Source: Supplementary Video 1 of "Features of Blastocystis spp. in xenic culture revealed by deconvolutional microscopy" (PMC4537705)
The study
The authors use a deconvolution microscope to film living Blastocystis, a single-celled gut parasite, in cultures that still contain other gut microbes. Cultures came from stool of irritable bowel syndrome patients and from healthy pigs; the host and subtype for this movie are not stated.

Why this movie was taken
To watch a living granular form over time, since earlier electron microscopy gave still images of dead cells. The paper describes a large central granule within this cell; the function of such granules is unknown. The movie appears to be a single grey transmitted-light view with no fluorescence colours. Fresh culture sediment was mixed with buffered saline, sealed under a coverslip and kept at 37 °C. Images are stated to be 15 min apart, with this cell observed for 6 h in total; the file holds more distinct frames than that would give, so the real time per frame is unsure. No clock or scale bar is visible in the first and last frames. Magnification for this movie is not stated.

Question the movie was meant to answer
What, if anything, changes in the cell and its contents over the recording?

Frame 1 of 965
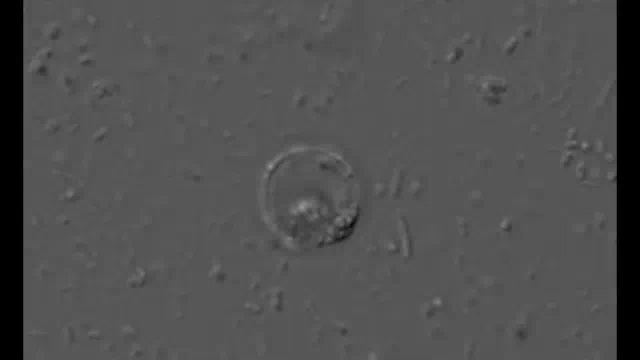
The cell is a granular-form Blastocystis, an anaerobic stramenopile of the gut with no flagella and no known means of swimming. In other work, such cells keep their nuclei, Golgi and mitochondrion-related organelles in a thin layer of cytoplasm pressed outward by a large central vacuole, which may serve in storage. Granular forms carry granules in that vacuole or in the cytoplasm; metabolic, lipid-storing and reproductive roles have been proposed, the last being disputed, and none is settled for this one.

At the start the cell is round with a continuous edge, so its surface appears intact and it is probably holding its osmotic balance in the saline. Most of its interior is smooth, as expected of a vacuole. A large, rough-textured body, probably the central granule the authors describe, lies off-centre within it. Smaller granules crowd the neighbouring rim, where cytoplasm seems thickest, and another small inclusion sits against the opposite rim. Nuclei cannot be identified without a stain.

Rods and cocci, presumably gut bacteria, surround the cell, the company this xenic culture keeps. Filming at 37 °C will test whether the granules move, change or leave, and whether the cell divides, changes form or dies. One frame cannot show whether it is metabolically active.

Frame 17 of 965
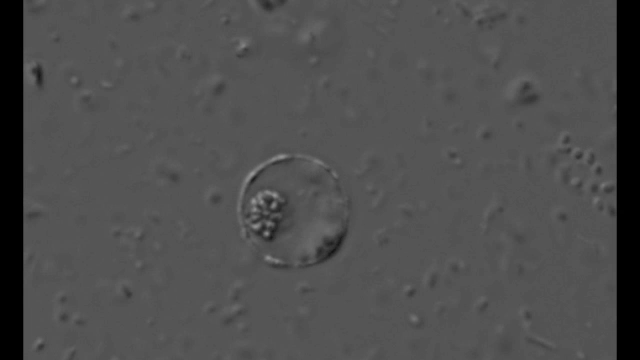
The central granule is loose inside the vacuole. It shifts from near the granular rim to the opposite side of the cell and ends close to the membrane, while the granules of the thick cytoplasm keep their place. Rotation of the whole cell would have carried both together, so the body is not firmly tethered and the vacuole contents must be fluid enough to let it pass. Most of the move falls in the middle of the interval. Brownian motion or slow flow in the vacuole could carry it; active transport is possible but nothing here requires it.

The body now resolves into a compact cluster of small rounded granules, probably because it has come into focus rather than newly assembled, and it travels as a unit, so something presumably holds them together. That alone does not make them progeny.

The cell's outline widens by about a tenth, which could be slight swelling or focus nearing its equator. The edge is faint beside the cluster, but no contents escape.

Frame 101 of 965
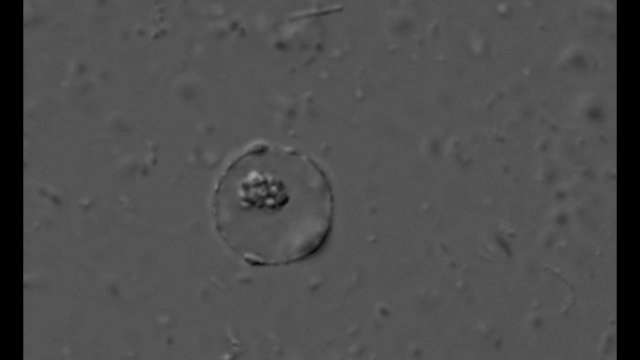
The central granule keeps wandering inside the vacuole, reversing direction repeatedly: it leaves the membrane, shifts back and forth, dips toward the lower rim and returns to the upper half. This lack of a steady heading favours Brownian motion or irregular flow over directed transport, though sparse sampling cannot exclude the latter. The cluster also presents changing outlines, so it is probably tumbling, yet it neither breaks up nor clearly grows. Its many granules stay small, none much wider than a tenth of the cell, and are held together by a matrix, membrane or simple adhesion.

Near frame 27 the rim away from the thick cytoplasm fades over about a quarter of the cell's width, then looks continuous again in the next image. No contents escape and the cell does not shrink, so the membrane probably left focus rather than ruptured, although a brief opening that resealed cannot be excluded.

The peripheral cytoplasm shows as a thin layer with local thickenings that hold their places, so the cell itself is not spinning. In other work such thickenings house nuclei and organelles, but these are unidentified here. The outline widens slightly again, by under a tenth, consistent with slow swelling, flattening or focus. No division or release occurs.

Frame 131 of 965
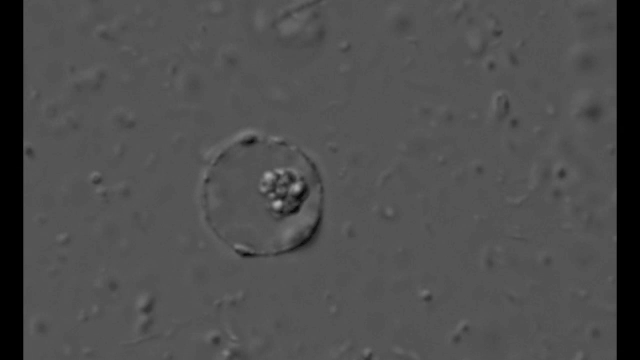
The vacuole still lets the central granule roam freely, and the cluster is now turning over more plainly as it goes. It lingers in the upper half while its elongated outline becomes nearly round, then drops about a third of the cell's width and swings up toward the opposite side, ending near the membrane. These uneven steps and changes of heading again suit thermal motion or irregular flow.

The cluster finally presents several large, distinct granules where finer ones showed before. Probably another face has come into view or focus; fusion or swelling of granules is possible, but the cluster has not clearly enlarged. Its granules may therefore differ in size, and none separates.

The cytoplasmic thickenings keep their positions along the rim, and the cell's width holds steady, so any earlier swelling has not continued. Nearby bacteria come and go, but none is seen entering the cell, and it neither divides nor releases its contents.

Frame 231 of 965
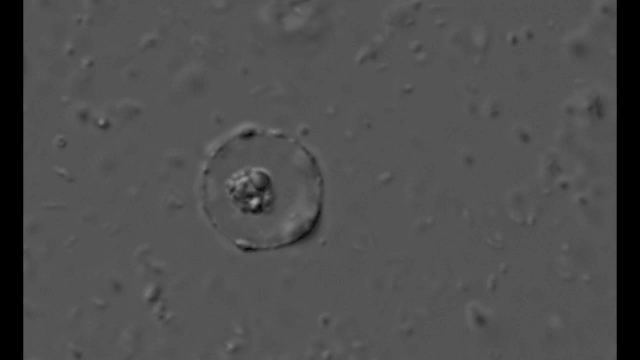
The central granule is changing in make-up as well as position: some of its granules are now much larger than any it showed before. In more than twenty earlier images of the turning cluster, no granule was much wider than a tenth of the cell. From about frame 201 smooth, rounded granules stand out, sometimes two together, and by the end one is about a sixth of the cell's width. Rotation alone is a poor explanation, because so many earlier views should have exposed such a body. Its fine granules look as sharp as before, so improved focus does not explain it either. Granules have probably swollen, merged or drawn material from their neighbours; no merger is caught in the act, and the cluster as a whole stays about the same size. Lipid, a vesicle or other stored material could look like this.

The cluster keeps roaming, from the lower half to the upper rim and out beside the thick cytoplasm. Having visited much of the vacuole in this plane, it shows no sign of a partition or fixed track. It also leaves the rim after each close approach, so any adhesion there is weak or brief.

The peripheral thickenings and the cell's width hold steady, without visible division or release.

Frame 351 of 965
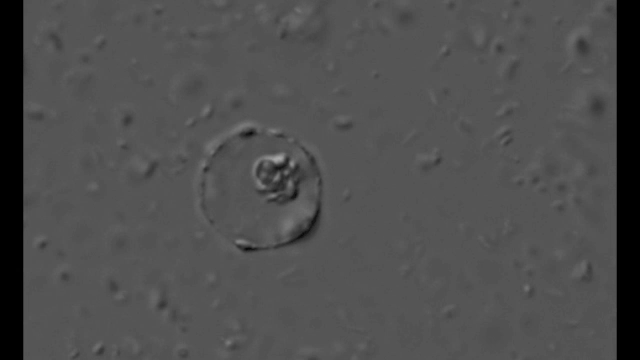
The central granule is still tumbling freely, and its largest granules are becoming a regular feature. A smooth body up to about a sixth of the cell's width now stands out in roughly three-quarters of the images, on the upper part, the lower edge or a flank of the cluster, and sometimes two lie side by side. Turning explains why it changes place and is sometimes replaced by a face of fine granules. Turning does not explain why such bodies were absent from nearly all the early views, so growth or merging of granules remains the better account of the trend. Whether one lasting granule or several are being seen is not yet clear. The large body switches between dark and bright, probably with focus, suggesting a refractive index different from its surroundings. Lipid would fit, but so would other dense material.

The cluster dips, rises, nears the rim opposite the thick cytoplasm, then crosses to the upper far side, so its wandering persists without a steady heading or lasting attachment. It sheds no granules, and its overall size shows no net growth. The cytoplasmic thickenings and cell width remain unchanged, indicating a stable vacuole and surface, with no sign of division.

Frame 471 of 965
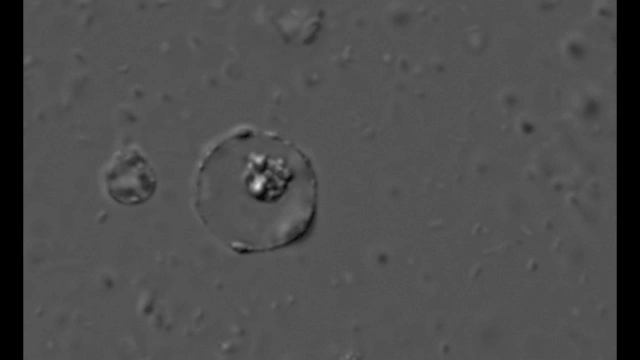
A second, much smaller cell has drifted in beside the granular form, and it came from outside the field, so it is not progeny released by the larger cell. It is a little under half as wide. Its clear interior and lumpy rim suggest a small vacuolar Blastocystis, though another gut protist or a yeast cannot be excluded. It hovers nearby without touching, and its dark peripheral inclusions change position between sightings, so it is probably tumbling. Passive drift would explain this without swimming. The granular form keeps its rim thickenings in place throughout, so it may be resting on, or pinned against, the glass.

Inside it, the central granule crosses to the side facing the newcomer and back, consistent with its earlier wandering. The large smooth granule shows on successive sides and once bulges as a clear sphere from the lower edge, yet stays attached. This strengthens the case for one persistent granule on a turning cluster. The cell neither divides nor releases anything.

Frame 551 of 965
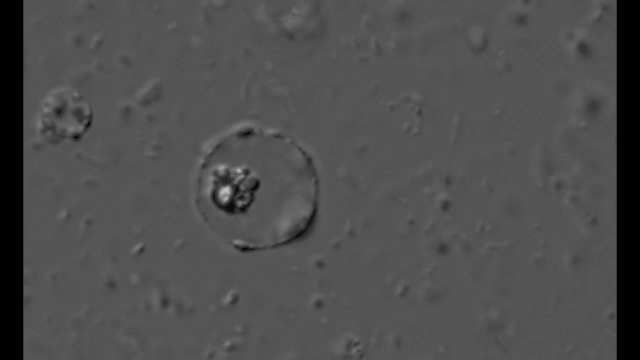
The two cells part without attaching. The smaller cell first drifts to within about a tenth of the granular form's width, with a gap still visible, then retreats by nearly one large-cell width. It turns as it goes and ends showing several dark inclusions around its rim. The reversal fits passive drift, and nothing suggests adhesion, fusion or exchange.

The central granule still roams the vacuole: it sinks toward the thick cytoplasm, rises near the upper rim, then crosses to the side facing the smaller cell. Midway, a smooth sphere about a fifth of the cell's width protrudes from the cluster. Elsewhere a bright spot lies within the cluster, perhaps the same sphere seen face-on and concentrating light, as a dense droplet could. At the end a second, smaller rounded granule also stands out, so the cluster may carry more than one large granule, which makes identifying a single persistent one less certain.

The cell's rim thickenings and width hold steady, with no division or release.

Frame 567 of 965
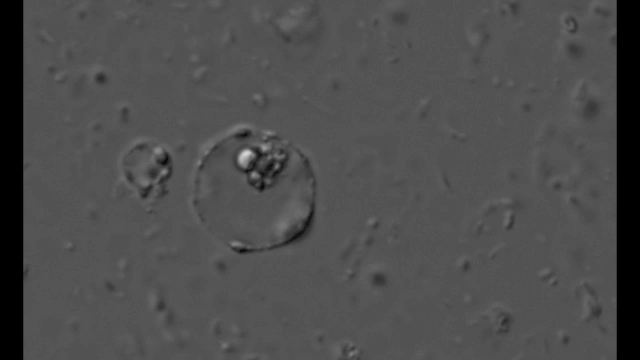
The smaller cell comes back, so the parting described earlier was only temporary. It closes to a little over a tenth of the granular form's width, then sits slightly farther off, still without contact. This second reversal again suits passive drift rather than attraction. It also turns to show a rounded inclusion at its rim and a ragged patch of material projecting beyond its outline. Similar roughness was on its far side before, so the patch is probably attached and turning with it: adhering bacteria, surface coat or extruded cytoplasm could all look like this.

Within the granular form, the central granule crosses the vacuole to the rim above the thick cytoplasm, then swings to the upper part. One smooth sphere, nearly a fifth of the cell's width, moves from the cluster's lower corner to its opposite upper side, consistent with roughly half a turn. It outsizes several rounded neighbours, again favouring one dominant granule, though its identity was not followed continuously. The cell's rim and width remain unchanged.

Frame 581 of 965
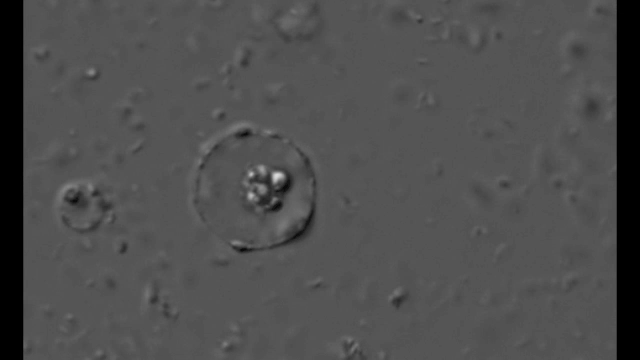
The smaller cell drifts away again, and its ragged patch now looks like part of the cell's surface. The cell first makes roughly a quarter turn, and the patch and rim inclusion swing round in the same direction, so the patch is attached rather than passing debris. The cell then holds that orientation as it moves off in uneven steps, until the gap reaches about two-thirds of the granular form's width. This third reversal fits passive drift in a fluid film, and the patch could still be adhering bacteria, coat or extruded cytoplasm.

Inside the granular form, the central granule crosses about 0.4 of the cell's width toward the lower rim, shifts to the side facing the smaller cell, then returns to mid-vacuole. The bright sphere passes from one flank of the cluster to the other, with several rounded granules exposed on the way. The cluster looks looser midway and compact at the end, probably from tumbling, since nothing detaches. The rim thickenings and cell width stay the same.

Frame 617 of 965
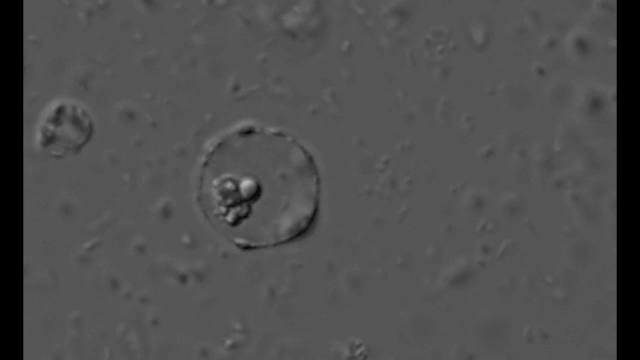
The central granule is still suspended freely in the vacuole, swinging almost from one side of the cell to the other. It crosses to the side facing the smaller cell, rises near the upper rim, sinks, rises beside the opposite rim, then returns toward the smaller cell. With no repeated path, thermal motion or irregular flow still suffices. The cluster looks compact for most of this, then shows a notched, lobed outline with one smooth sphere, nearly a fifth of the cell's width, standing out from it. Slight loosening is possible, but tumbling probably exposed the lobes, since nothing detaches.

The smaller cell wanders up, down and up again, ending almost one large-cell width away. Its outline becomes mostly smooth, so the ragged patch has turned out of view or been lost; that weakens my suggestion that it is part of the surface. Several dark inclusions still line its rim.

The granular form keeps its rim thickenings and width, without dividing or releasing contents.

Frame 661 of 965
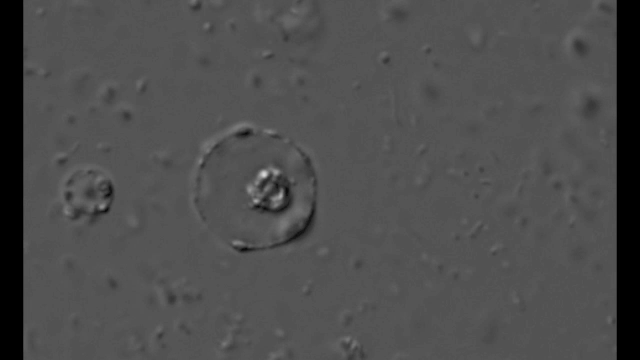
The lobed outline of the central granule was mostly a matter of viewing angle. The cluster looks compact, then notched, then lobed again, and finally nearly round, while nothing detaches, so tumbling explains it better than the loosening I allowed earlier. The dominant smooth sphere appears on the lower side, then on the side facing the smaller cell, and is absent from the final face. Midway a second, smaller bright granule stands opposite it, supporting more than one large granule. The cluster swings back and forth across the vacuole, so the contents remain fluid.

The smaller cell retreats, approaches to roughly a quarter of the granular form's width, and drifts off again without contact, as expected of passive drift. Its knobbly, ragged margin returns, so the patch probably had turned out of view rather than been lost, restoring the case for attachment.

The granular form's rim thickenings and width hold steady, with no division or release.

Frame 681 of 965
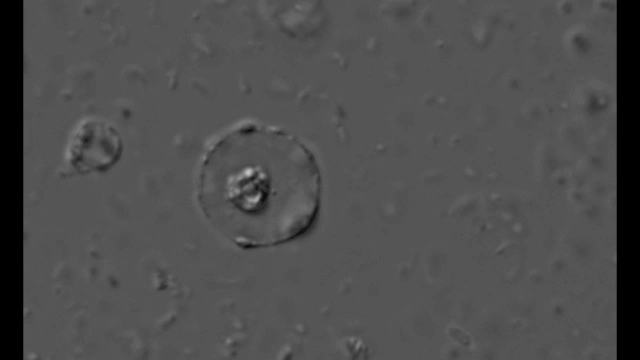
The central granule now shows its make-up most clearly: one large smooth sphere with smaller granules packed against it. The sphere first appears face-on as a smooth disc ringed by fine granules, then in profile as a protruding ball about a fifth of the cell's width, and finally the cluster looks compact again. Tumbling links these views simply and strengthens the case for one persistent sphere, though lipid remains only a guess. In profile the cluster crosses toward the far upper rim with the sphere still on much the same side, then returns, so a firm bond must hold them. A tiny speck beside it at the end could be a loose granule or an overlying bacterium.

The smaller cell approaches, retreats and drifts upward. Its ragged patch trails beaded material and swings from the top to the side facing the granular form, then to the opposite side, confirming attachment. Surface coat carrying bacteria would fit.

The granular form keeps its rim and width, without division.

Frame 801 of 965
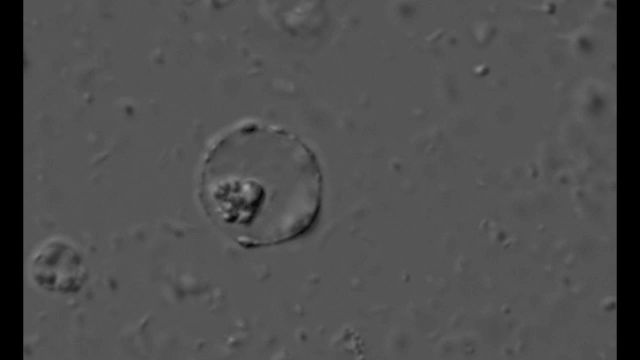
The central granule keeps its dominant sphere through a longer run of turns, which favours one lasting body. A smooth sphere about a fifth of the cell's width shows in most images, on the cluster's flank, lower edge or upper side, while the cluster crosses the vacuole repeatedly. Its brightness varies from pale to dark grey, probably with focus and orientation, so this need not mean chemical change. Fine granules stay packed against it.

Tiny dark specks appear over the vacuole in a few images, once two together, each gone in the next. They are about half as frequent as similar specks in the open medium. A granule loose in the vacuole should stay in view more often, so bacteria passing above or below the cell are the simpler explanation, and shedding remains unsupported.

The smaller cell approaches to about a quarter of the granular form's width with its ragged patch turned toward it, then drifts partly out of view and back, ending just over one large-cell width away. Dark material crosses its clear interior, probably rim inclusions seen face-on, so it may not be simply vacuolar.

The granular form's rim and width stay stable, without division or release.

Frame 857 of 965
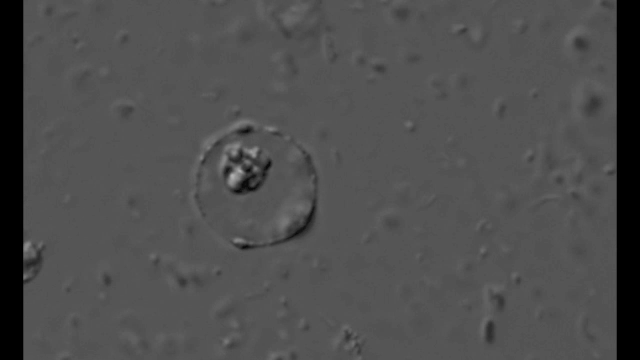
The central granule is still turning freely, and its sphere shows on nearly every side of the cluster: the upper edge, the flank facing the thick cytoplasm, the lower edge, and the side facing the smaller cell, where it protrudes as a smooth ball about a fifth of the large cell's width. Its direction in one image does not predict the next, so the cluster probably turns too far between images for any single turn to be traced. The same holds for its place in the vacuole. That is expected if thermal motion or irregular flow reshuffles the cluster within each interval, and nothing holds one face toward the rim. Mostly finer granules sometimes replace the sphere before a large rounded granule reappears, probably the same body. The cluster ends near the upper rim, without shedding or clear growth in overall size.

The smaller cell briefly shows a clear centre ringed by inclusions, so my doubt that it was simply vacuolar weakens: the dark material was probably rim inclusions seen face-on. It then drifts in and out of view, its ragged patch still attached at the end.

The granular form keeps its rim thickenings and width, with no division or release.

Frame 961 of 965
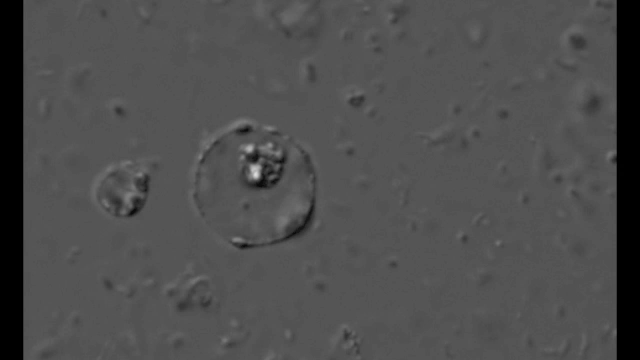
The granular form nears the end of the recording with its fluid vacuole, thin peripheral cytoplasm and freely tumbling central granule still in place, but the granule no longer has the uniformly fine texture it had at the start. One smooth sphere, about a fifth of the cell's width, shows on all sides of the cluster in turn, and a second bright granule sometimes sits apart from it. No comparable sphere was seen in the opening views, so granules have probably grown or merged within a cluster of almost constant size. The cluster sinks, crosses to the thick cytoplasm, passes mid-vacuole and ends near the upper rim. Tiny dark specks over the vacuole come and go between images, more like bacteria passing above or below than a shed granule.

The smaller cell returns, passes close beside and then above the granular form, closing to about a twentieth of its width without visible contact, retreats by about a large-cell width and comes partway back. Its ragged patch changes sides as it turns.

Apart from early widening by nearly a fifth, the granular form shows no division, release or change of form. Thermal motion or flow could explain the movement, so it does not prove viability, and the granule's function stays unknown.

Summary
The granular-form Blastocystis is built as a fluid vacuole wrapped in thin cytoplasm, with a loose granule cluster inside. By frame 17 the cluster had crossed the vacuole, and it then roamed and tumbled through frame 961 without a steady heading or lasting attachment. From frame 131 its position in one image does not predict the next, and it favours no side, so thermal motion or irregular flow is sufficient. The cluster stayed together and kept nearly the same overall size, but its make-up changed. Only fairly small granules showed up to about frame 131; larger smooth ones appeared from about frame 201, and one sphere about a fifth of the cell's width dominated later (567, 801). The rim thickenings held their positions, so the cell itself did not spin and may have been held against the glass. Its outline widened by nearly a fifth between frames 1 and 101, through swelling, flattening or focus, then stayed steady. A smaller cell, possibly a vacuolar Blastocystis, came in from outside the field by frame 361 and approached and retreated repeatedly, without visible contact, probably drifting passively. Because the frame interval is uncertain, I give frame numbers rather than hours.

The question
The movie answers the question partly. Two things change in the contents. The central granule's position and orientation change throughout (frames 1, 231, 567, 661 and 961). Its largest granules also become larger, mostly between about frames 131 and 471, while the cluster as a whole does not clearly grow, divide, break up or leave. Swelling, merging or transfer of material between granules could do this; no merger was caught. Rotation or focus alone is unlikely, because the many early views showed no such sphere and the fine granules stayed equally sharp. Specks over the vacuole are brief and scattered, as passing bacteria would be. The cell keeps its form and rim from about frame 101 onward, and no division, lasting rupture or release is seen; a rim gap near frame 27 was gone in the next image. The movie lends no support to a reproductive role for this granule, but cannot exclude one on a longer timescale. It shows neither the granule's function nor its composition, and does not prove viability. In other work, granular cells occurred in both viable and non-viable populations (PMC4664278).

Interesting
First, the cluster gains one dominant sphere, sometimes with a second large granule. This could be lipid coalescing into a droplet: Sudan-positive droplets were reported in the central vacuole of ostrich isolates, though not of the human isolate compared with them (PMC4222385). I am fairly sure that larger granules emerged, but not of their chemistry or mechanism. A live neutral-lipid dye with fast imaging, and correlative electron microscopy, would test it.

Second, the cluster moves freely while the peripheral cytoplasm stays put, suggesting a fluid vacuole without partitions or firm tethers. I am confident of the free movement but less so of its cause, because the images are too far apart to follow a path. Rapid tracking, compared with ATP-depleted or cytoskeleton-inhibited cells and paired with a viability dye, would separate thermal from driven motion.

Third, the smaller cell carries a ragged patch that turns with it, while the larger cell's outline is smooth. The patch could be surface coat, adhering bacteria or extruded cytoplasm; bacteria on the coat have been reported by scanning electron microscopy (PMC6115916). Attachment is likely; identity is unknown. Lectin and bacterial-DNA labelling, with a Blastocystis-specific probe for the cell itself, would help.

